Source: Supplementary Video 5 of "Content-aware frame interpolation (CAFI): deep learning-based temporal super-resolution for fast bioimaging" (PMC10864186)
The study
The authors adapt two deep learning networks, Zooming SlowMo (ZS) and Depth-Aware Video Frame Interpolation (DAIN), to predict missing images between consecutive microscopy frames, and test them on several kinds of time-lapse data.

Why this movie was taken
It is the test on living Dictyostelium discoideum cells adhering to agar pads. Cells are described as GFP-labelled (the methods mention transient eGFP and tdTomato expression); the signal is shown in grey. Inverted spinning-disk confocal, 63x oil objective, 2-min frame intervals. Title cards separate sections; the first reads "2x temporal CAFI". Four panels show the same field: Ground Truth (top left, the recorded sequence), Input (bottom left; for this test every second frame was removed), CAFI (DAIN) (top right) and CAFI (ZS) (bottom right), in which the missing frames are predicted. A clock is printed in each panel, probably min:s. Scale bars 10 µm (full view) and 4 µm (zoomed-in view). The picture fades at the end.

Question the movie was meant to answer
How do the cells move and change shape, and how do the predicted sequences compare with the recorded one?

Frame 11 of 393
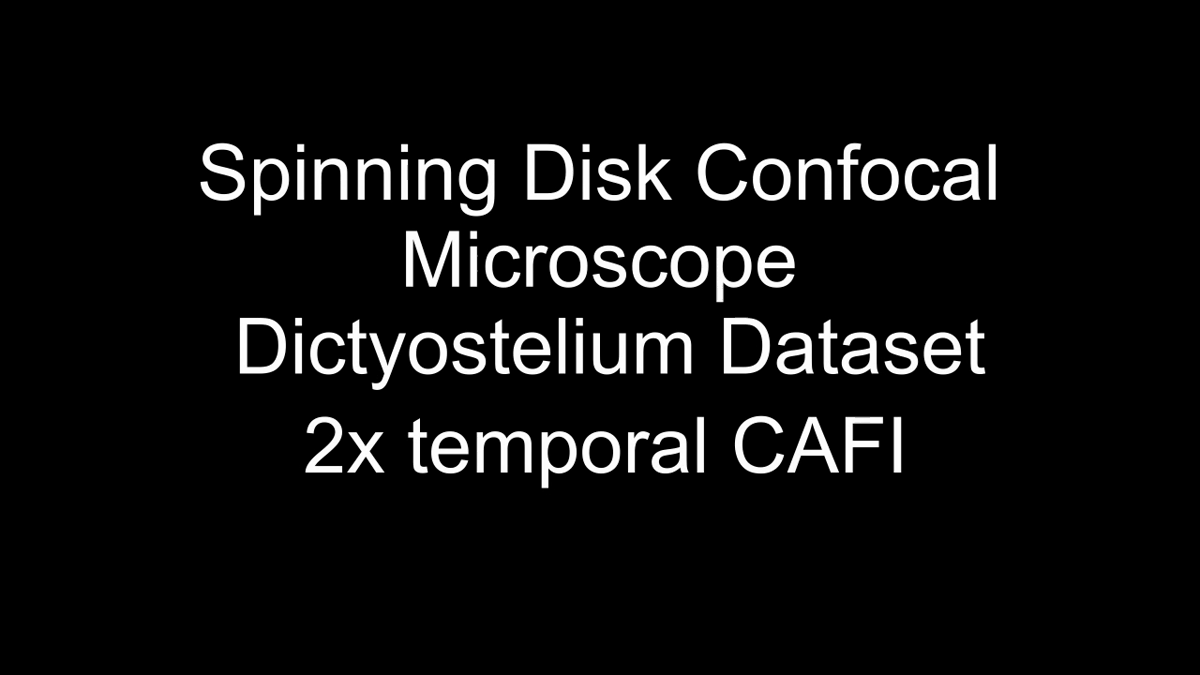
Dictyostelium discoideum is a soil amoeba that hunts bacteria as a single cell and, when starved, gathers with its neighbours by following pulses of cAMP. In other work, its crawling depends on Arp2/3-driven branched actin, which pushes out pseudopods at the front under Ras and PI3K signalling, while myosin II contracts the rear and sides and helps peel the cell from its support. New pseudopods often arise by splitting of old ones and typically last a minute or less, so a cell's outline is constantly rebuilt. Here the amoebae adhere to agar and carry GFP; if it is free in the cytoplasm, which the background does not state, it will report cell body shape rather than actin itself.

The test asks whether networks can recover shapes the cells took in the removed frames. Smooth displacement should be predictable from the images on either side, but a pseudopod that grows and retracts between two retained frames leaves no trace to interpolate. With the stated 2-min interval doubled, such short-lived protrusions are probably the hardest case.

This frame is only the title card for the twofold test. No cells are shown yet, so their shape, polarity, developmental stage and movement remain unknown.

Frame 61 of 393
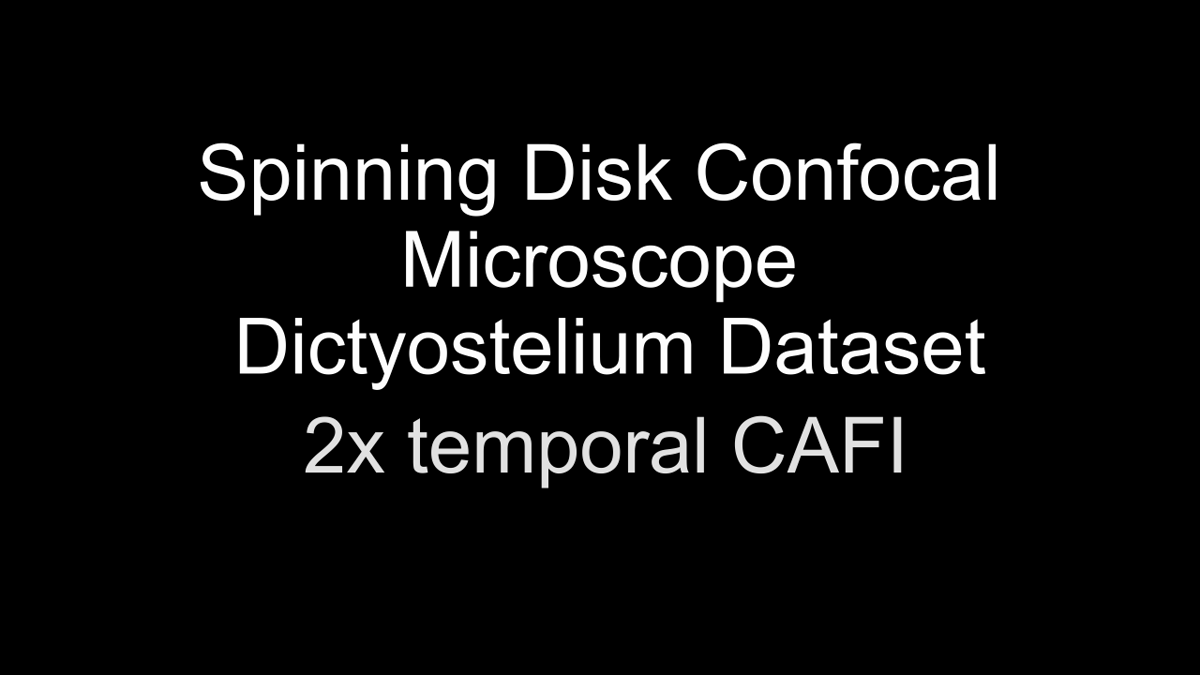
The amoebae are still out of view: the title card for the twofold test persists and only begins to fade, so this interval adds no evidence about their shape, polarity or movement, and no experimental time has been shown passing.

One expectation is worth setting before they appear. In other work, vegetative Dictyostelium cells crawl at about 4 µm per minute (PMC2581918) and starved ones at about 10 µm per minute (PMC2668753), and cells are very roughly 10 µm across. At the stated 2-min spacing, a starved cell could move about two body lengths between recorded images and a vegetative one most of a body length, and up to twice that once every second image is removed. If cells here overlap their own earlier outlines from image to image, they are either moving slowly, perhaps because they are settled on the agar or not strongly polarised, or the true interval is shorter than stated. The printed clock should help separate these possibilities.

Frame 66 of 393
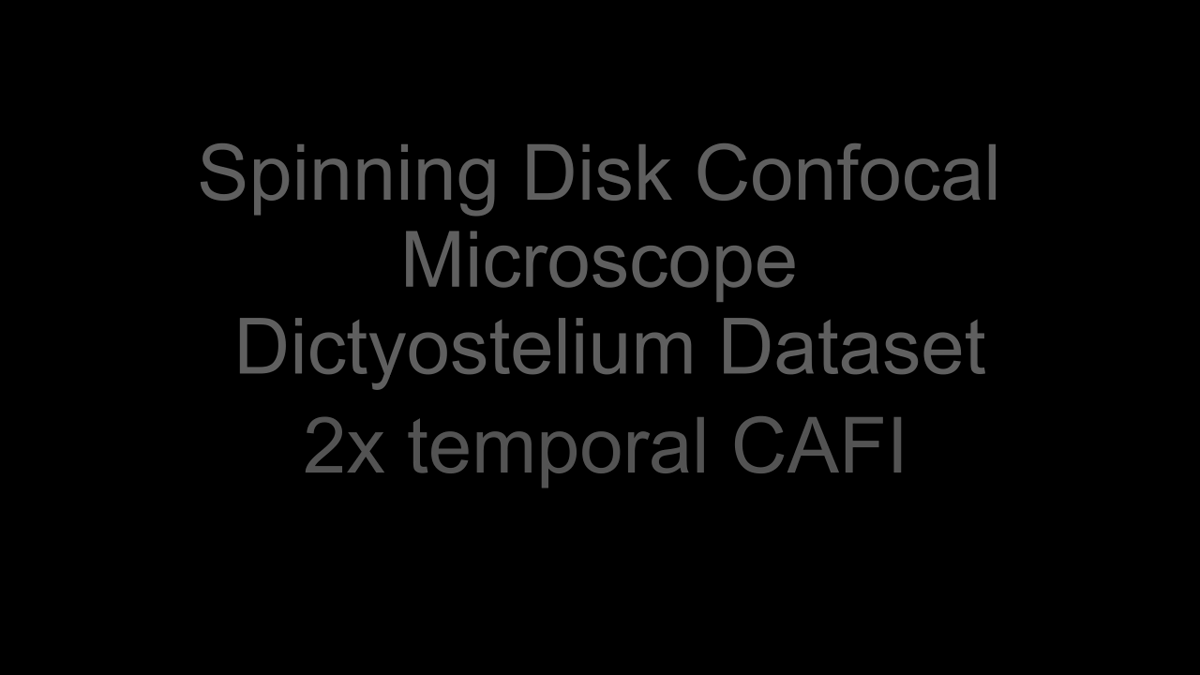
The amoebae have still not appeared: the title card is only fading out, so this interval says nothing about their shape, polarity or crawling, and the dimming is an edit between sections rather than any loss of GFP signal.

When the cells do come into view, the first thing to read is their form. In other work, growing, vegetative Dictyostelium tend to be irregular, with several pseudopods competing around the edge, whereas starved cells that have become responsive to cAMP are elongated, with one dominant front and a contracting rear, and may line up head to tail in streams. Which of these the cells resemble would suggest their developmental state, which the background does not give. It would also bear on the interpolation test, because a persistently polarised cell should probably be easier to predict than one that keeps changing its leading edge.

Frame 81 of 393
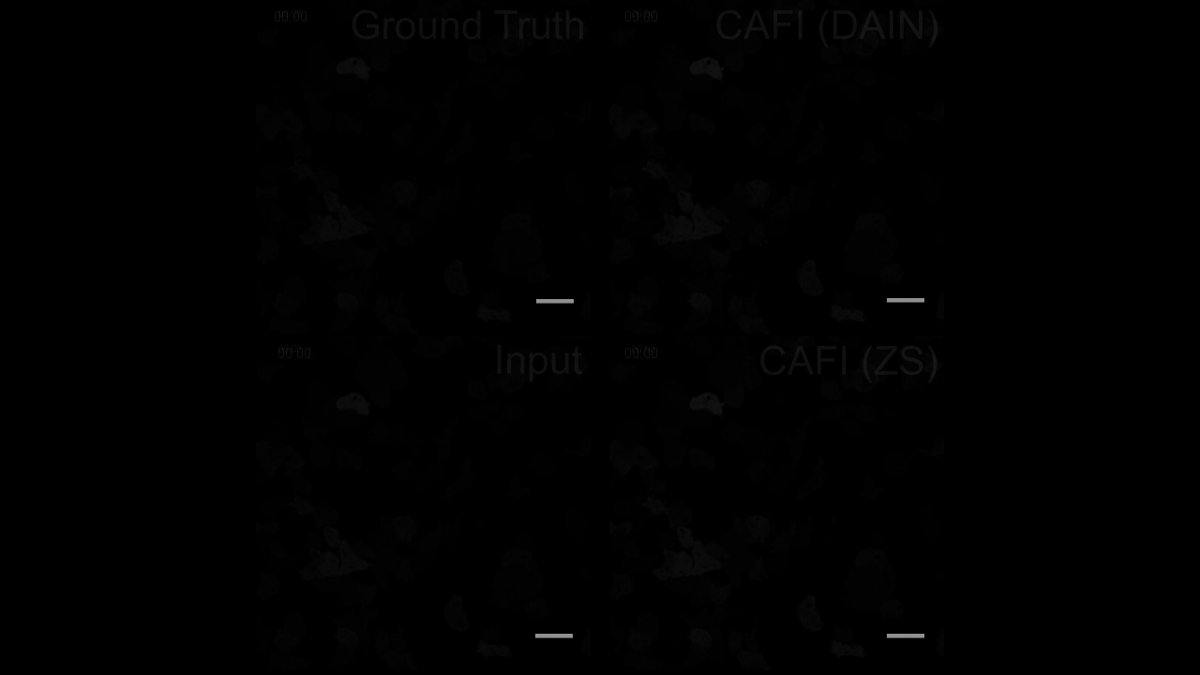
The amoebae come into view at clock 00:00 as a crowded population, mostly irregular or rounded and roughly 6 to 13 µm across, with a few slender ones and several in touching clumps. Few have an obvious single front, and no head-to-tail streams are evident, so they look more like vegetative or early-starved cells than cAMP-responsive aggregating ones, though one snapshot cannot settle this.

GFP fills the cell bodies, which supports a largely cytoplasmic reporter. It is missing from small round spots that are probably vacuoles, either contractile vacuoles expelling water or macropinosomes and other endosomes. Brightness differs greatly between neighbours, probably because each cell expresses a different amount of GFP, as expected of transient expression; how each cell sits in the confocal section may add to this.

All four panels show essentially the same cells, as expected if the starting image was retained as input. No movement can be read yet, and the overall dimness is the fade-in.

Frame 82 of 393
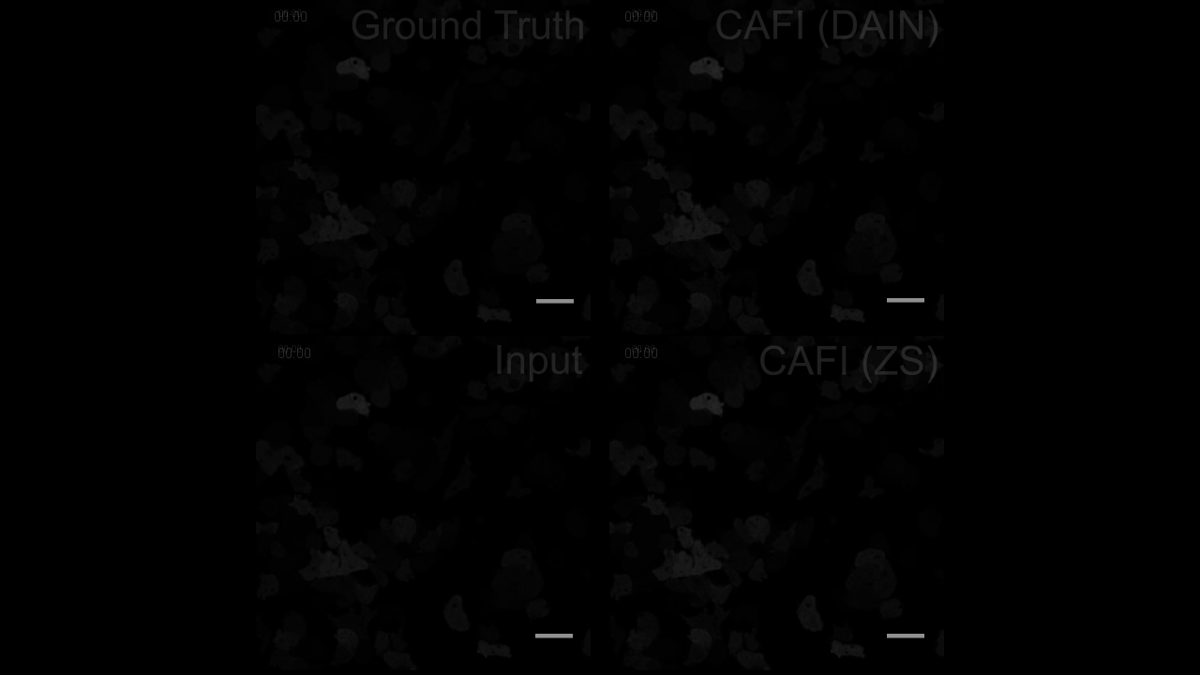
The amoebae have not moved or changed shape: every outline matches the previous image, the clock still reads 00:00, and the overall brightening is the fade-in, not a rise in GFP.

The fade-in does show more of the population's faintly labelled members. Weakly fluorescent cells fill several apparent gaps beside the brightest cluster, so the amoebae are more crowded than they first looked. The large rounded body on the sparser side seems to be several overlapping or closely pressed cells of different brightness rather than one giant cell, though a multinucleate cell cannot be excluded without a nuclear or membrane marker.

Some cells carry more than one projection, including a small three-armed cell and a dim one with several pointed corners below the cluster. These fit several pseudopods competing around the edge, but some could be retracting tails or attachment points; only later images can tell which extend.

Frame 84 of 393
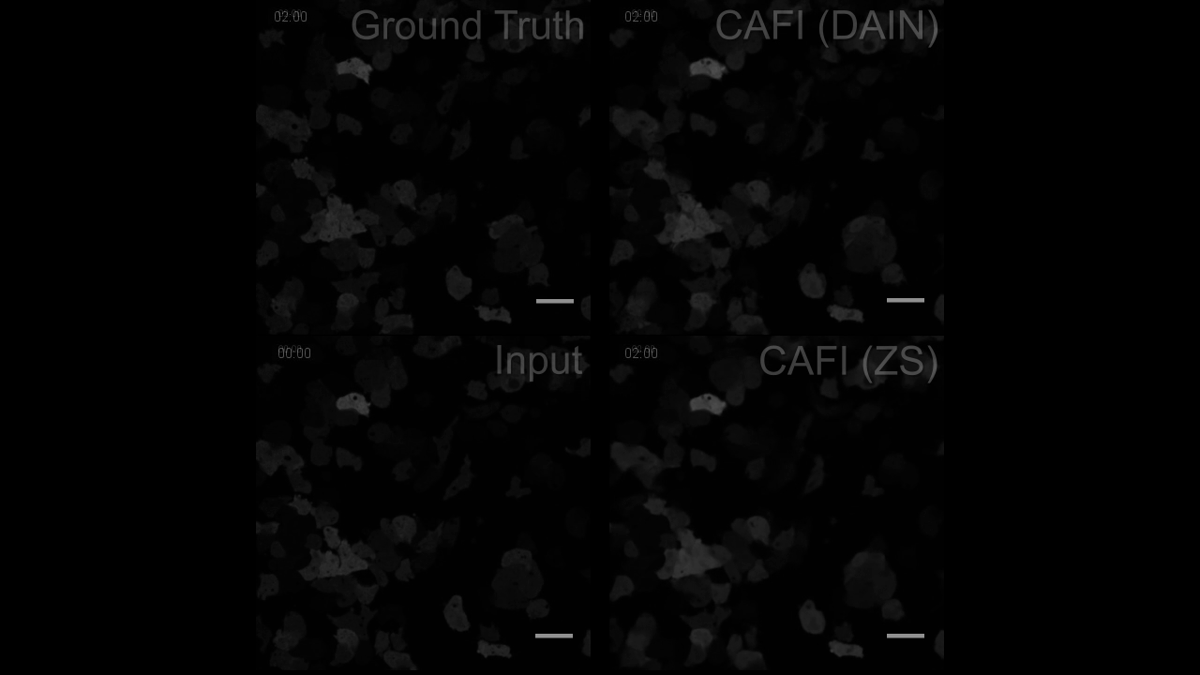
The amoebae remodel their edges more than they travel. In the recorded sequence, two minutes have passed by the printed clock, yet most recognisable cells still overlap their starting outlines. The brightest cell becomes more arched, and the solitary bean-shaped cell broadens with little net movement. Net speeds of these cells are probably only a micrometre or so per minute, low for crawling *Dictyostelium*. Competing pseudopods that cancel each other out, with actin pushing at several edges and myosin II pulling others in, would explain this, but a two-minute gap hides back-and-forth movement.

At the large rounded body, the brighter upper cell shifts sideways and stands out from its dimmer partner, strengthening the view that separate cells are pressed together or overlapping.

Input still shows 00:00, so both networks are predicting this moment. They place the cells well, but blur that upper cell into the body and soften edges in the bright cluster, where shape changed more than position.

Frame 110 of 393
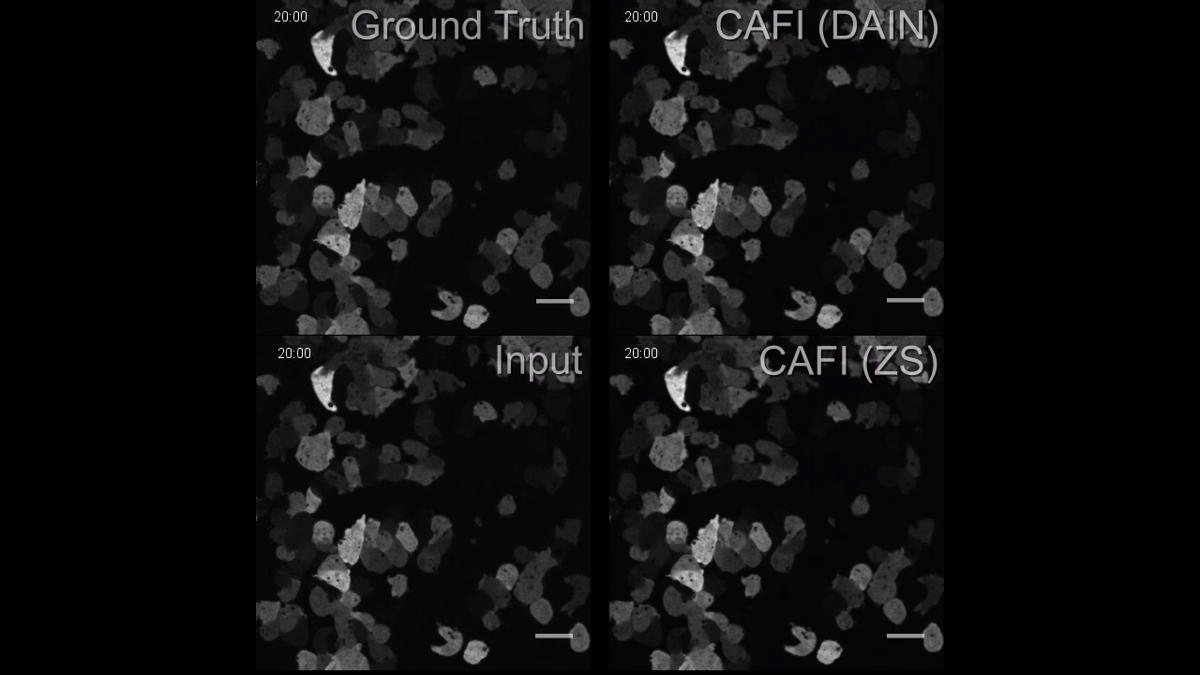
The amoebae repolarise and loosen their contacts more than they migrate. By 10 min the brightest cell bends as one end pushes out at an angle. By 20 min it is a wedge turned roughly a quarter turn, with a broad end and a narrow tail holding a vacuole. It has shifted only about 10 µm. Actin protrusion probably took over at the new front while myosin II drew in the rest.

The large rounded body resolves into separate cells, making one multinucleate giant unlikely. The bright cluster also opens into an elongated cell and a wedge-shaped one. The bean-shaped cell meets its neighbour by 16 min; by 20 min they have parted and it is crescent-shaped. That hollow could be a macropinocytic cup or a gap between two pseudopods. No streams form.

At 20:00 the panels match because this image was retained. The predicted images at 10 and 14 min smooth the cluster's jagged edges, consistent with protrusions changing within the missing intervals.

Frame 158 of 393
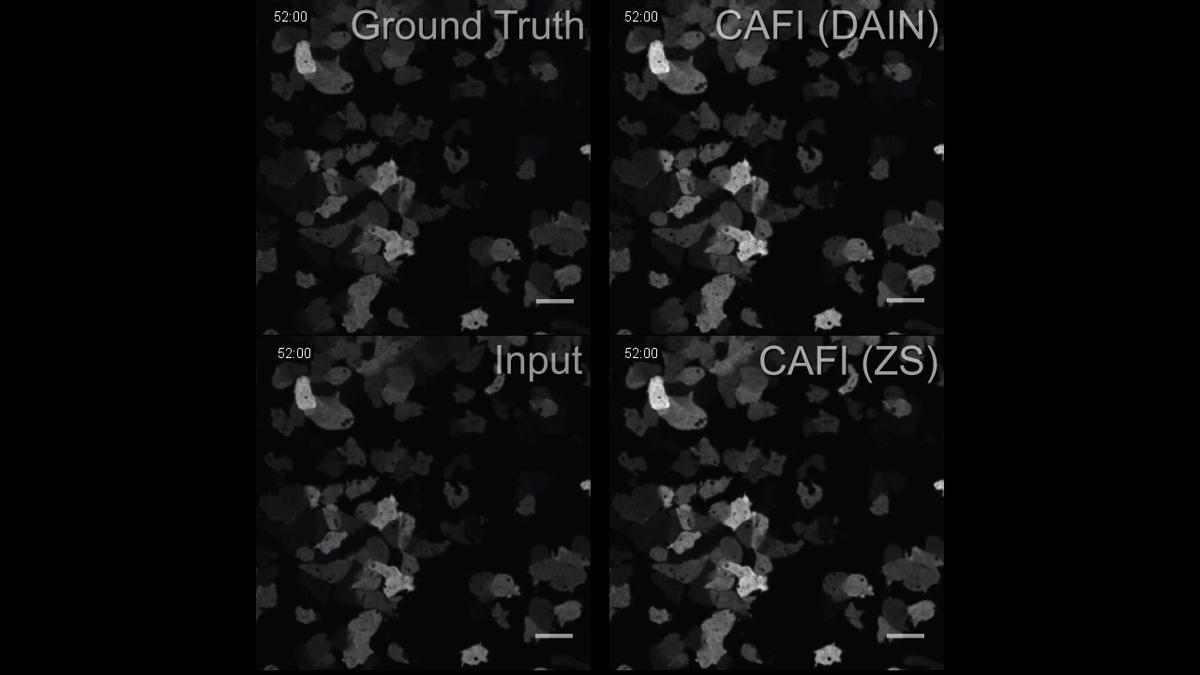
The amoebae keep rebuilding their shapes while gaining little ground, so protrusion and retraction largely balance. The brightest cell goes from wedge to curved with a thin tail (24–30 min), then to a spiky block (36–40 min), and ends as a short rod only about 5 µm from where it was. The bright cell beside the former crescent hardly leaves its place in 32 min, though its edge sprouts new points, as if many small actin protrusions compete and none wins.

The crescent's hollow is gone by 24 min, when that cell is elongated with no large new vacuole, so a gap between pseudopods now seems likelier than a macropinocytic cup.

The central cells press or overlap around 36–40 min, then rearrange around an open gap by 52 min. Contacts look transient, and no streams form, although 52 min is short for starvation-induced aggregation.

At 30 and 46 min, both networks keep cell positions but smear jagged edges and crowded contacts.

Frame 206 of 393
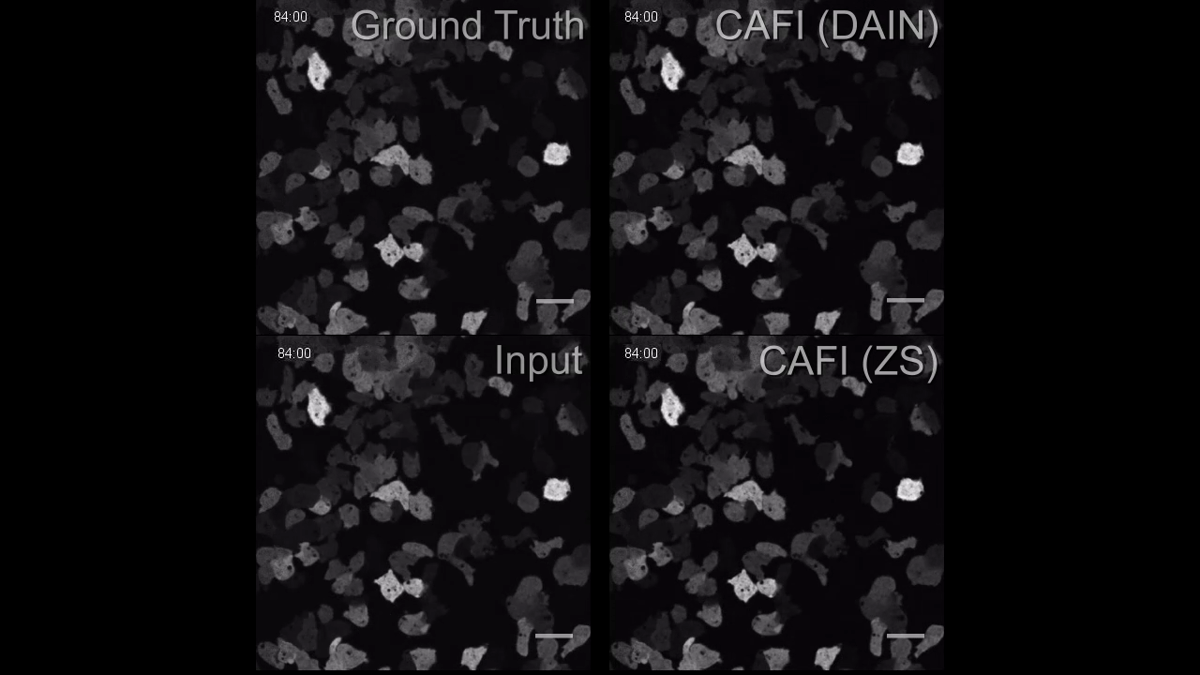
The amoebae still spend most of their protrusive activity reshaping themselves, though some gain ground. A very bright cell enters from the margin: at 62 min it is forked, with either two competing pseudopods or an open macropinocytic cup, and by 68 min it lies fully in view. It keeps changing outline, cross-shaped at 78 min and a compact block at 84 min, and its body crawls roughly 8 µm from 64 to 84 min. By contrast, the solitary spiky cell that had lain beside the crescent stays within about 1 to 2 µm of its place for all 32 min while its points come and go, as expected if no actin front dominates.

In the lower part of the bright cluster, two similarly bright cells touch, part and press together. They are already two bodies at 56–66 min, each with its own vacuole and a seam between them. At 68–72 min they are packed into one lobed outline, which is notched at 78 min, and by 84 min they meet only at a narrow neck. Because both were present before the packing, this is transient contact rather than division.

No streams form. At 78 min both networks turn the entering cell's pointed outline into a smooth oval, losing its short-lived protrusions.

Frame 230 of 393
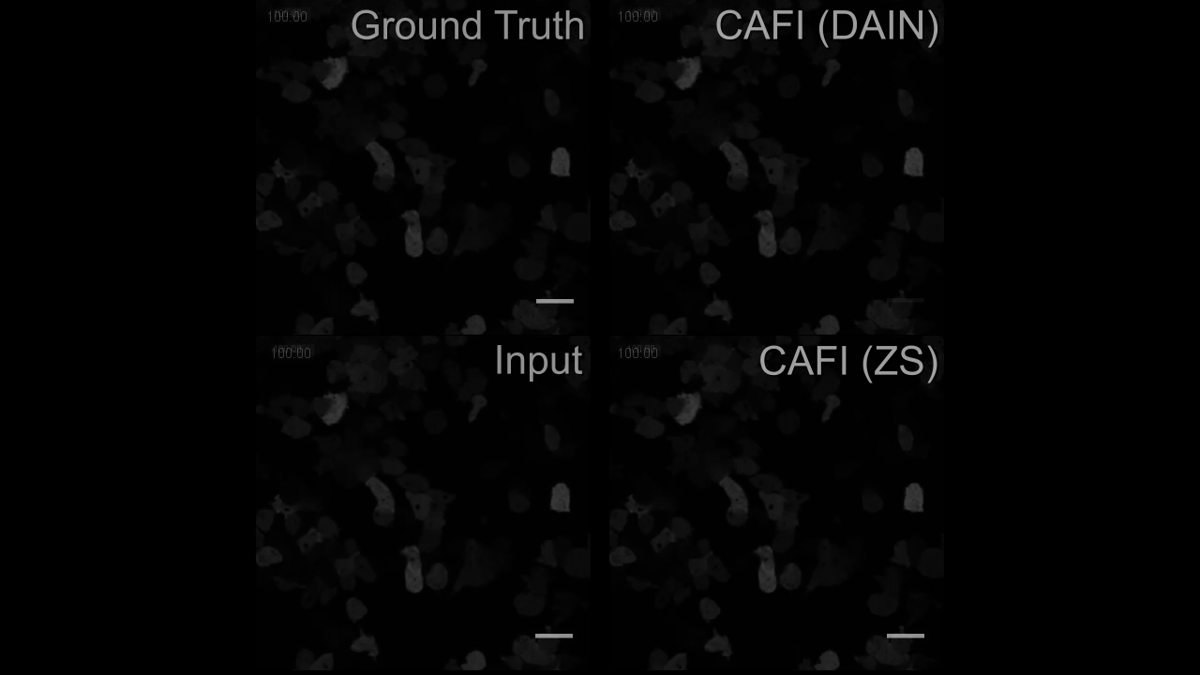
The amoebae keep turning over their shapes with modest net travel, and a few briefly become elongated. The two bright touching cells press together again by 86 min and slide over one another. A bright seam stays visible between them through 94 min, as expected where two GFP-filled bodies overlap in the section, so they have not fused. By 100 min they lie end to end as a rod with a brighter and a dimmer half, beside a dimmer, rounded cell.

At 92–96 min one of the pair pushes out an arm and that dimmer neighbour curves beside it, then they draw apart, another transient contact. Higher in the cluster, a broad cell turns and lengthens into a curved rod, probably as one actin front outcompetes the others. The brightest cell of the earlier intervals, on the opposite side of the field, becomes branched by 92 min and compact again by 100 min. The very bright cell that had entered from the margin instead stays a compact block within about 2 µm of its place, so neighbours are not changing in step. There are still no streams.

At 86 and 94 min both networks blur the seam and the new arm. The final dimming is a fade-out, not GFP loss.

